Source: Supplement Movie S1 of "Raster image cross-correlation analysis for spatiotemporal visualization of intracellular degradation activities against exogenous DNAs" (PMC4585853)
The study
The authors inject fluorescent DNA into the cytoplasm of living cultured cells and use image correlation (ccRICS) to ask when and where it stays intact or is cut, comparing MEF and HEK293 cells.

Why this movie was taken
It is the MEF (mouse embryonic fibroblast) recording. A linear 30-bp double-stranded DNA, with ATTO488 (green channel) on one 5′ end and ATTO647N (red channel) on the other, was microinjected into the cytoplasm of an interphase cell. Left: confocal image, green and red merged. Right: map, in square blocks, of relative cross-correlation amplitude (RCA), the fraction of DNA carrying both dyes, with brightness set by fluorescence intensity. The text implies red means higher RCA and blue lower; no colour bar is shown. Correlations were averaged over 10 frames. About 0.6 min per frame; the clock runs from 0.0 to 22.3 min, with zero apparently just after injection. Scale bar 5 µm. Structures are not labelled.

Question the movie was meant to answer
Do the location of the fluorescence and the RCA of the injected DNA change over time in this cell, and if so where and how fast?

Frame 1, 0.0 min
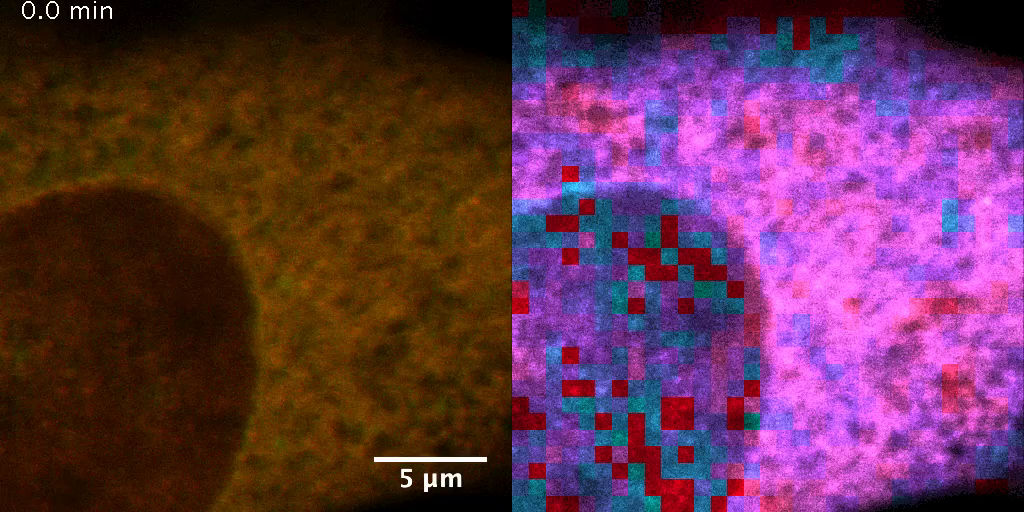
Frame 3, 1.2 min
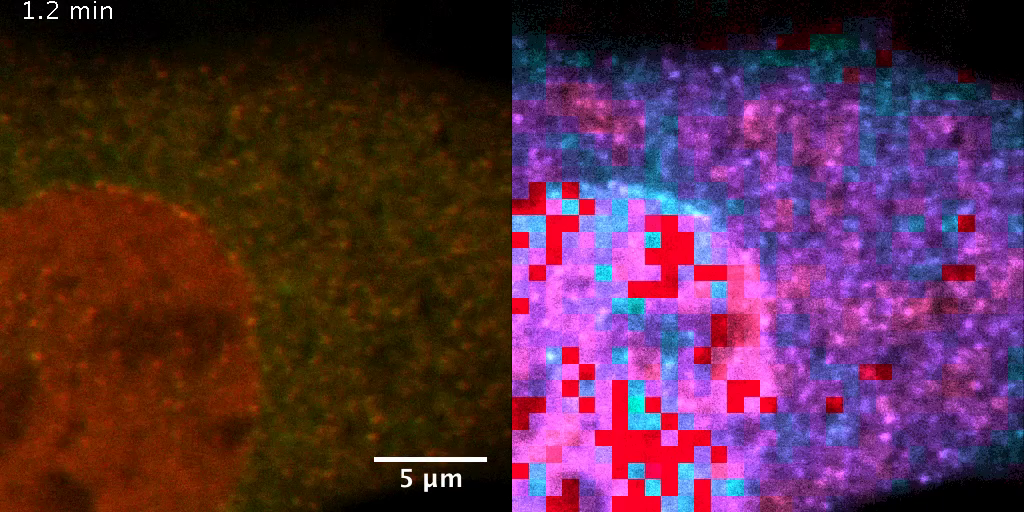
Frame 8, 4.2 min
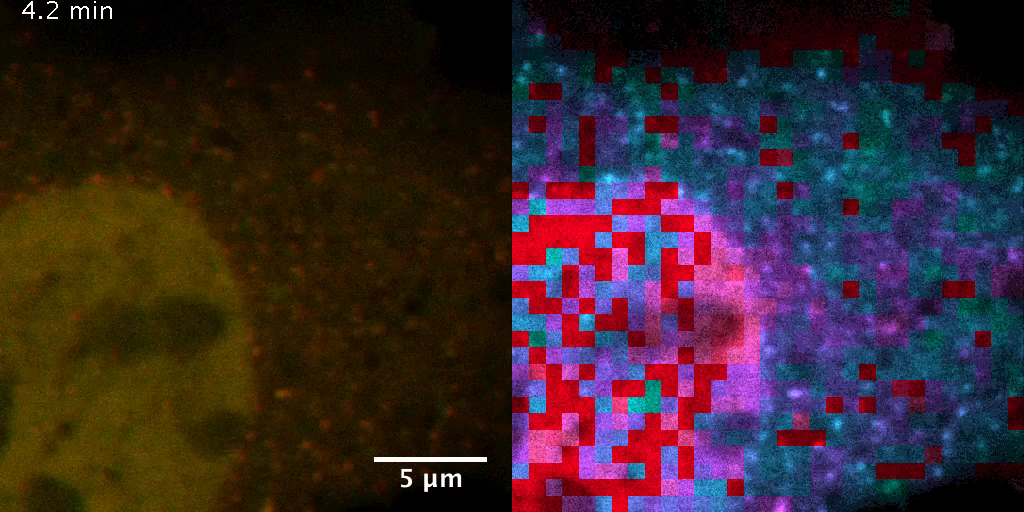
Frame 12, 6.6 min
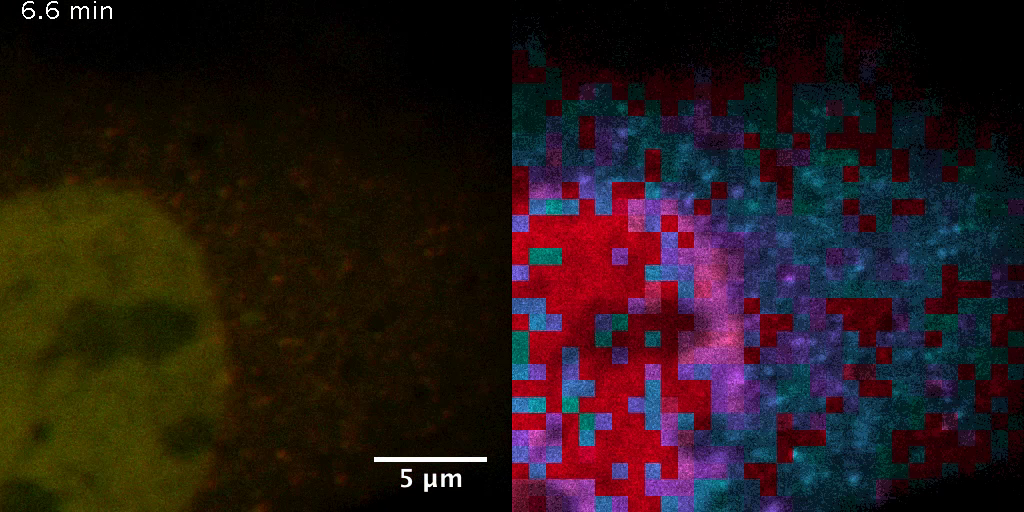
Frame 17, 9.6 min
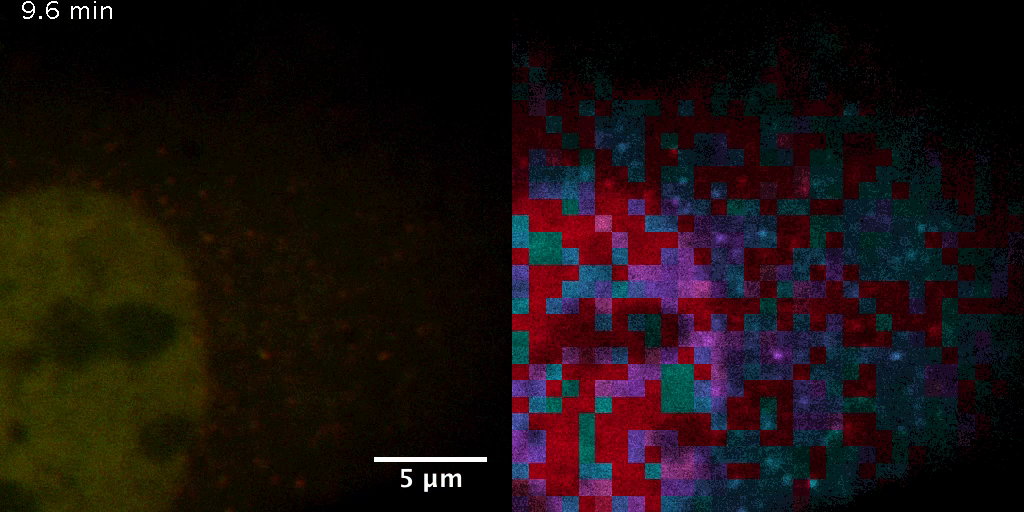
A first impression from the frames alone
The two ends of one duplex enter the nucleus in sequence, ATTO647N first and ATTO488 one to three minutes later. Seen: nuclear ATTO647N rises by 0.6 min and dominates at 1.2 to 1.8 min. ATTO488 catches up mainly between 2.4 and 3.6 min, while the diffuse cytosol leans toward ATTO488 in the interval. Established: a 3' exonuclease working on both strands should leave two roughly similar 5'-labelled products, so a strong asymmetry is not expected from strand trimming alone. Inference: the products may differ in size or partners, one end may be attacked first, or the more hydrophobic ATTO647N may drive entry or binding. The background does not mention a lag between the two ends.

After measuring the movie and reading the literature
Red DNA label fills nucleus before green
In one mouse cell injected with a short DNA carrying a red tag on one end and a green tag on the other, the red signal filled the nucleus within about a minute while the green built up over about five minutes, so the tags were not entering together on one intact molecule, but the movie cannot show whether the dye or the DNA strand sets the order.

What is missing comes first. There is one mouse cell, with no dye swap, no free-dye or single-strand injection and no nuclease-resistant duplex. The order of entry is seen; its cause is untested.

A short duplex with ATTO647N on one 5' end and ATTO488 on the other was injected into the cytoplasm of a mouse fibroblast. Intact duplex would bring both colours into the nucleus together. Instead, nuclear red is half-risen by 0.6 min and peaks at 1.2 min, while nuclear green is half-risen at 1.7-1.8 min and peaks at 5.4-6 min. The order holds in 65 of 65 blocks of that one nucleus. The nuclear-to-cytosolic ratio agrees: red reaches 2.2 by 1.2 min and levels off near 2.4, while green climbs from 0.5 to 3.1 by 4.2 min. The cytosol leans green by only about 11%, and only around 1.2-1.8 min. The first reader's observation stands, except that green enters continuously from the start.

The lag does not repeat in HEK293 (0 of 2 nuclei). The injected HEK nucleus shows no early red entry, then a slow, nearly red-only rise in 16 of 16 blocks. A neighbouring nucleus shows the opposite, with green in and red out. The lack of early red is what one would expect if free red label in the probe were not the cause, because an ATTO647N single strand enters HEK293T nuclei rapidly. That rests on one cell and an assumed common probe stock. The neighbour speaks against a dye that is always faster.

The likeliest account is that processing in the fibroblast put the dyes on different products, and the red product became nucleus-permeant and retained first. Dye chemistry and strand-specific processing remain about equally open. Green brightening on release could exaggerate the lag. The paper's cross-correlation curve has barely fallen when red entry ends, which would count against processing. However, its averaging window may be as long as 6 min, so I do not use it either way.

The paper reports nuclear accumulation in fibroblasts and credits degraded fragments, without separating colours; its main figure shows only 0 and 5.4 min. Another fibroblast in its supplement has a dark nucleus at 5 min, so entry may vary between cells. The nearest work uses the same dyes and design and reports both colours spreading; I found no lag in the passages read and could not view its figures. What is new is only the order, in one cell.

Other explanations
1. Dye chemistry after release (about 0.40, inside the best explanation). ATTO647N is cationic and hydrophobic, ATTO488 anionic (established knowledge). For: the late HEK rise is almost red-only. Against: the neighbouring HEK nucleus does the opposite, and in MEF green ends with the higher nuclear/cytosolic ratio. Test needed: dye swap, free dyes; cannot be run.

2. Strand- or end-specific processing (about 0.30, inside the best explanation). For: ATTO647N single strands are nucleus-retained; early nuclear red looks speckled and the later signal smooth, by eye only. Against: fragment length is not measured, and both blunt ends are open to a 3' exonuclease. Test needed: dye swap, TREX1-deficient MEF; cannot be run.

3. Free ATTO647N strand or dye in the probe (about 0.15). For: Fig. 2d amplitudes by eye allow up to about 40% red particles without green (upper bound, volume mismatch included). Against: green-only particles are similarly allowed (about 32%), and HEK shows no early red (one cell).

4. Photophysics or bleaching as main cause (about 0.10). For: field-mean green stays flat (30.8 to 30.1) from 1.2 to 4.2 min while red falls 63.9 to 44.2, so green brightening on release or faster red loss may exaggerate the lag. Against: it does not explain the early red rise or the nuclear/cytosolic ratios.

5. Focus, drift, saturation, display (under 0.05). Shared optics, no saturation, same order in 65 of 65 blocks.

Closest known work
- PMC4895045 (opened), nearest. Same: 30-nt/30-bp DNA, ATTO488 and ATTO647N, cytoplasmic microinjection, fibroblasts, loss of cross-correlation in minutes, both colours spreading through the cell, rapid nuclear accumulation of an ATTO647N single strand, TREX1 dependence. Different: 3'-overhang duplex; no lag between colours in the passages read; its figures could not be viewed. Left as new: only the minutes-long red-before-green order, in one cell.
- PMC6344898 (opened in passages). Same: microinjected labelled oligonucleotides accumulate in nuclei in minutes by diffusing and binding, with more than one fluorophore. Different: stable single-stranded LNA.
- PMC5344492 (opened in passages). Dual-labelled RNA integrity and nuclear translocation; no time course of two ends after microinjection.
- PMC4491651 (search listing only). DNA size and nuclear transfer.

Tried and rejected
- A one-compartment entry fit (1.61/min red, 0.41/min green) had R2 of only 0.77 and 0.72; not used.
- Using Fig. 5i to time degradation against entry was dropped, because the averaging window may be about 6 min.
- Automatic nuclear-edge finding failed in early frames when nucleus and cytosol were equally bright; fixed interior regions were used.
- A first fixed HEK nuclear region drifted into cytoplasm and overstated the rise; replaced by followed regions. Frame 34 of a check lands on the scale bar and is discarded.
- Pixel clipping does not hide HEK green: at most 1.2% zero pixels in the nucleus.
- High-pass red/green correlation was not interpreted, since video chroma compression mixes channels.
- Neighbouring HEK nucleus: hand-placed boxes, jittered, frames 8-16 only.

